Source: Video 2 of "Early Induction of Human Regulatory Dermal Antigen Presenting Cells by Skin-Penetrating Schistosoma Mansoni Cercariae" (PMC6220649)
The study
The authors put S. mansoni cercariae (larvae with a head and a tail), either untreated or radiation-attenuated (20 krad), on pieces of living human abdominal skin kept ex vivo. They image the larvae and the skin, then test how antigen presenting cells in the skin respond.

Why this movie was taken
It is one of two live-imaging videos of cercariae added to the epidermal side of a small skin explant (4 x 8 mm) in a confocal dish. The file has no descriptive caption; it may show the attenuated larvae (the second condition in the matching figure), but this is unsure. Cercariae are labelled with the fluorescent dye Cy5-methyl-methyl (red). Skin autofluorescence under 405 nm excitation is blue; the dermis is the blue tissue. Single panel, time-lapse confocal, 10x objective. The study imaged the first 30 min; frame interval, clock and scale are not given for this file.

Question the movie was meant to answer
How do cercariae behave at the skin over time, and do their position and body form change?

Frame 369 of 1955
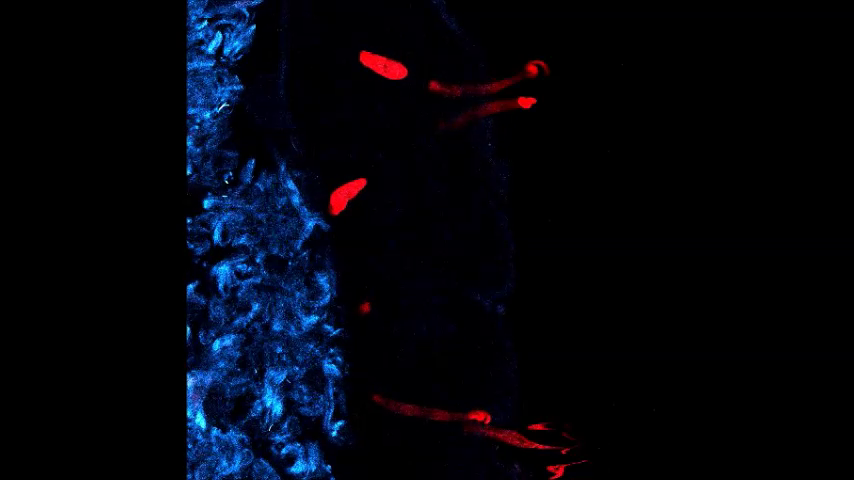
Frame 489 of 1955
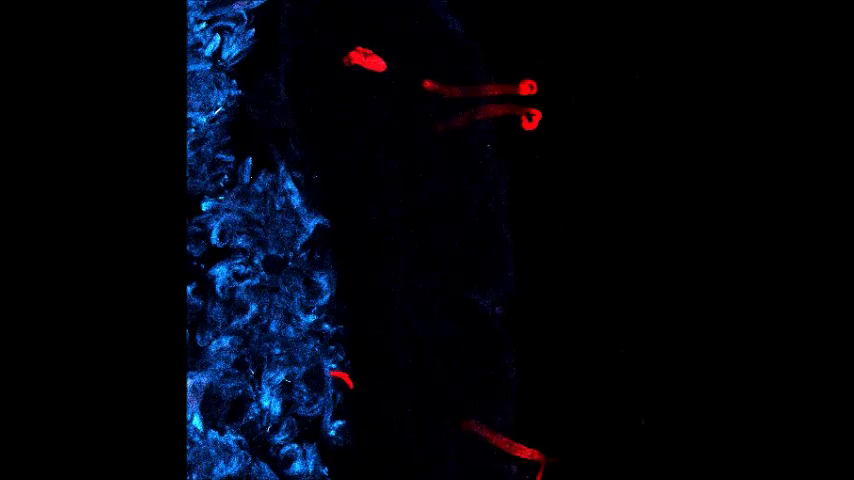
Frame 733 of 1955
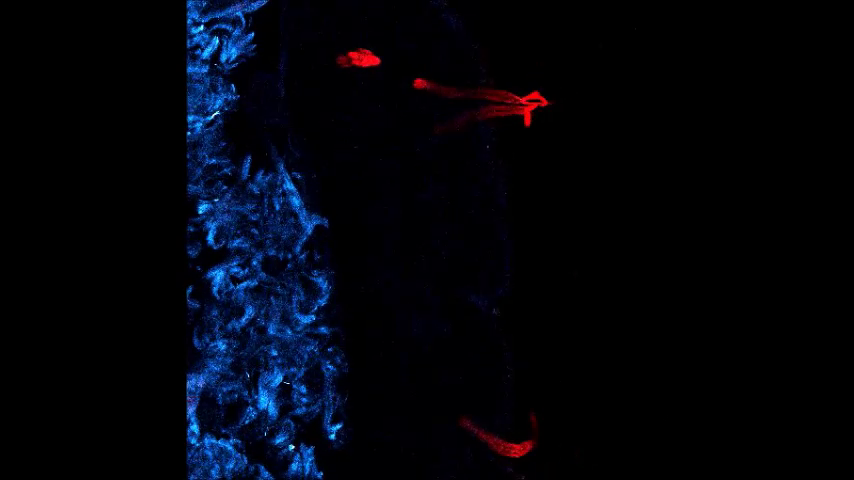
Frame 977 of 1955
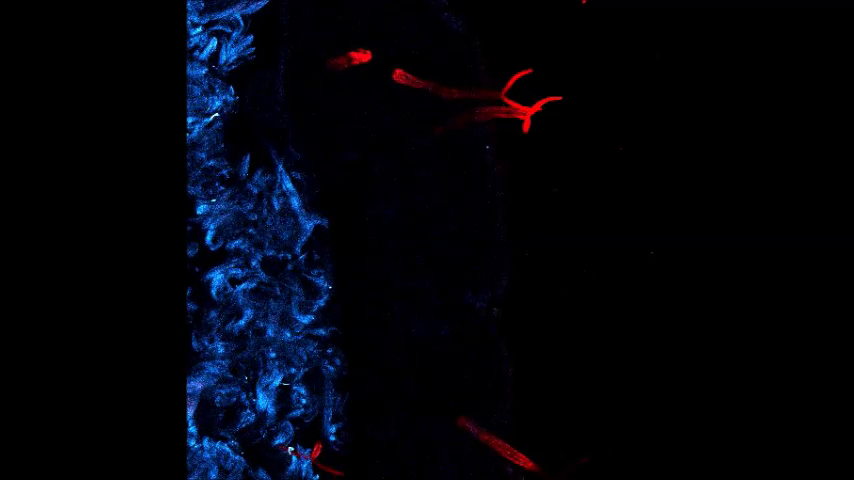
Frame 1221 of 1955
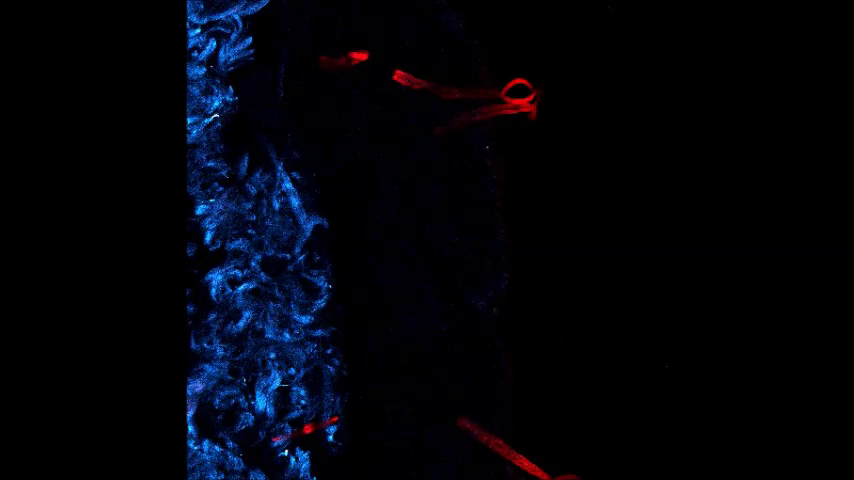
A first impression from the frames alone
A whole tail, forks included, is taken into the skin. Frames: after the outer body leaves the section, its tail glides through the outer layer (335-447) and the forks reach the dermal border (489-502). A forked tail later overlaps dermal lobes (837-1953). Established knowledge: tails are usually shed during entry, so tail entry brings extra larval tissue and glycocalyx into skin. Inference: the tail was towed by a still-attached body and could be an added antigen source. Identity is uncertain because no tail is visible there at 558-781.

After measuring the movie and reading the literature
One larva's forked tail enters the skin
In this movie one of four skin-invading parasite larvae had its whole forked tail move in as far as the edge of the dermis, an outcome the source paper already describes and counts.

Three limits come first: this single plane cannot show whether the tail is still joined to its body, whether it lies inside tissue, or whether its two sightings are one tail.

A schistosome larva often drops its forked tail as it enters skin. In this movie 1 of 4 tails goes in whole. The outer larva of the lower pair moves inward with its tail close behind: over frames 169-333 both move at about 0.3 px per frame, with a median gap of 6 px. The body leaves the section. The tail keeps to its path, fades near the same place, and its folded forks sweep through the layer during frames 361-441. At 461-469 they open into a clear Y beside the dermis, visible to about 509. Drift is ten pixels or less, and the neighbouring tail stays at the surface. The observation is real.

The cause is less certain than the first reader supposed. At high gain the joint looks continuous at 149-165, but a dark notch appears by 181. The gap lies within 5-9 px in only 28 of 42 frames and is dark in 27. The upper cluster's tail crept inward by about 29 px behind a wide gap. Towing is the better reading, at about 60%; a shed tail following the tunnel remains open.

From about 829 a forked object lies among dermal lobes, on the dermal side of the edge in projection. Its size fits a tail's forks, but nothing clear links it to the first sighting for about 280 frames, and the blue signal beneath it does not show whether it is inside tissue.

In Video_1, 0 of 3 entering larvae took the tail in; one clearly sheds it at the surface. So the count over both movies is 1 of 7, too few to compare conditions.

The source paper already reports this. It names intact penetration as one of three routes, counts it (14 of 23 untreated, 4 of 18 attenuated invaders), illustrates it in Fig. 2B, and discusses late tail loss and glycocalyx as possible immune influences. The opened mouse-ear study found that tails never enter. The only supplementary image, now opened, shows cell subsets and no larvae.

What remains is a labelling detail: Fig. 2A, which matches this field, marks the object at the junction with the arrowhead for heads, while the movie shows a fork that crosses the drawn line. The antigen idea is untested here and close to the authors' own discussion.

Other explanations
(a) The tail separated at about 165-181 but kept moving along the tunnel, by its own beating or tissue pull (about 35%). For: the notch at 181; the upper cluster's tail, with a gap of about 29-35 px at 441-521, still advanced from x=419 to 390 during 641-961 with under 1 px dermis drift over 701-861. Against: that advance is slow and its forks stay outside; it too may be joined out of plane. (b) The later object is another larva's tail (about 30%). For: roughly 280 frames without a clear signal. Against: the second lower tail remains at the surface to the end, and no other tail is seen entering; entry from outside the plane or field is not excluded. (c) Movement along the cut face or between tissue and glass (about 15%; may hold together with a or the main reading). For: single side-view plane; dark layer about 150 px, roughly three body lengths, thick for abdominal epidermis unless cut obliquely; blue not consistently lower under the object. Against: larvae enter from the outer edge, and the authors read the layer as epidermis. (d) Drift or splice: rejected.

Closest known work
PMC6220649 (source, opened): same event class, same movie, with counts; it does not trace this individual tail in the passages read. PMC2759291 (opened): confocal imaging of labelled S. mansoni cercariae in mouse ear; opposite result, tails detached in every case and "never entered the skin"; host, skin site and label differ. The source cites authors who contradict tail loss at entry (refs 45, 62, 63), not opened. PMC8275615 and PMC6816793 (search results only): head and tail differences, no skin imaging in the abstracts. Left as new: only the frame-by-frame course of one tail and the arrowhead detail in Fig. 2A.

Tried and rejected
Drift and splices as the cause. Linking frames 513-829 by averaging red: nothing found above crosstalk. Displacement of dermal blue: inconclusive. Arm span as proof of identity: agrees with surface tails but the ranges are too broad to identify one. Gap constancy as proof of attachment: weaker than first reported. Length scale not given, because the scale bars sit in other panels. One script ran out of memory and was rerun.

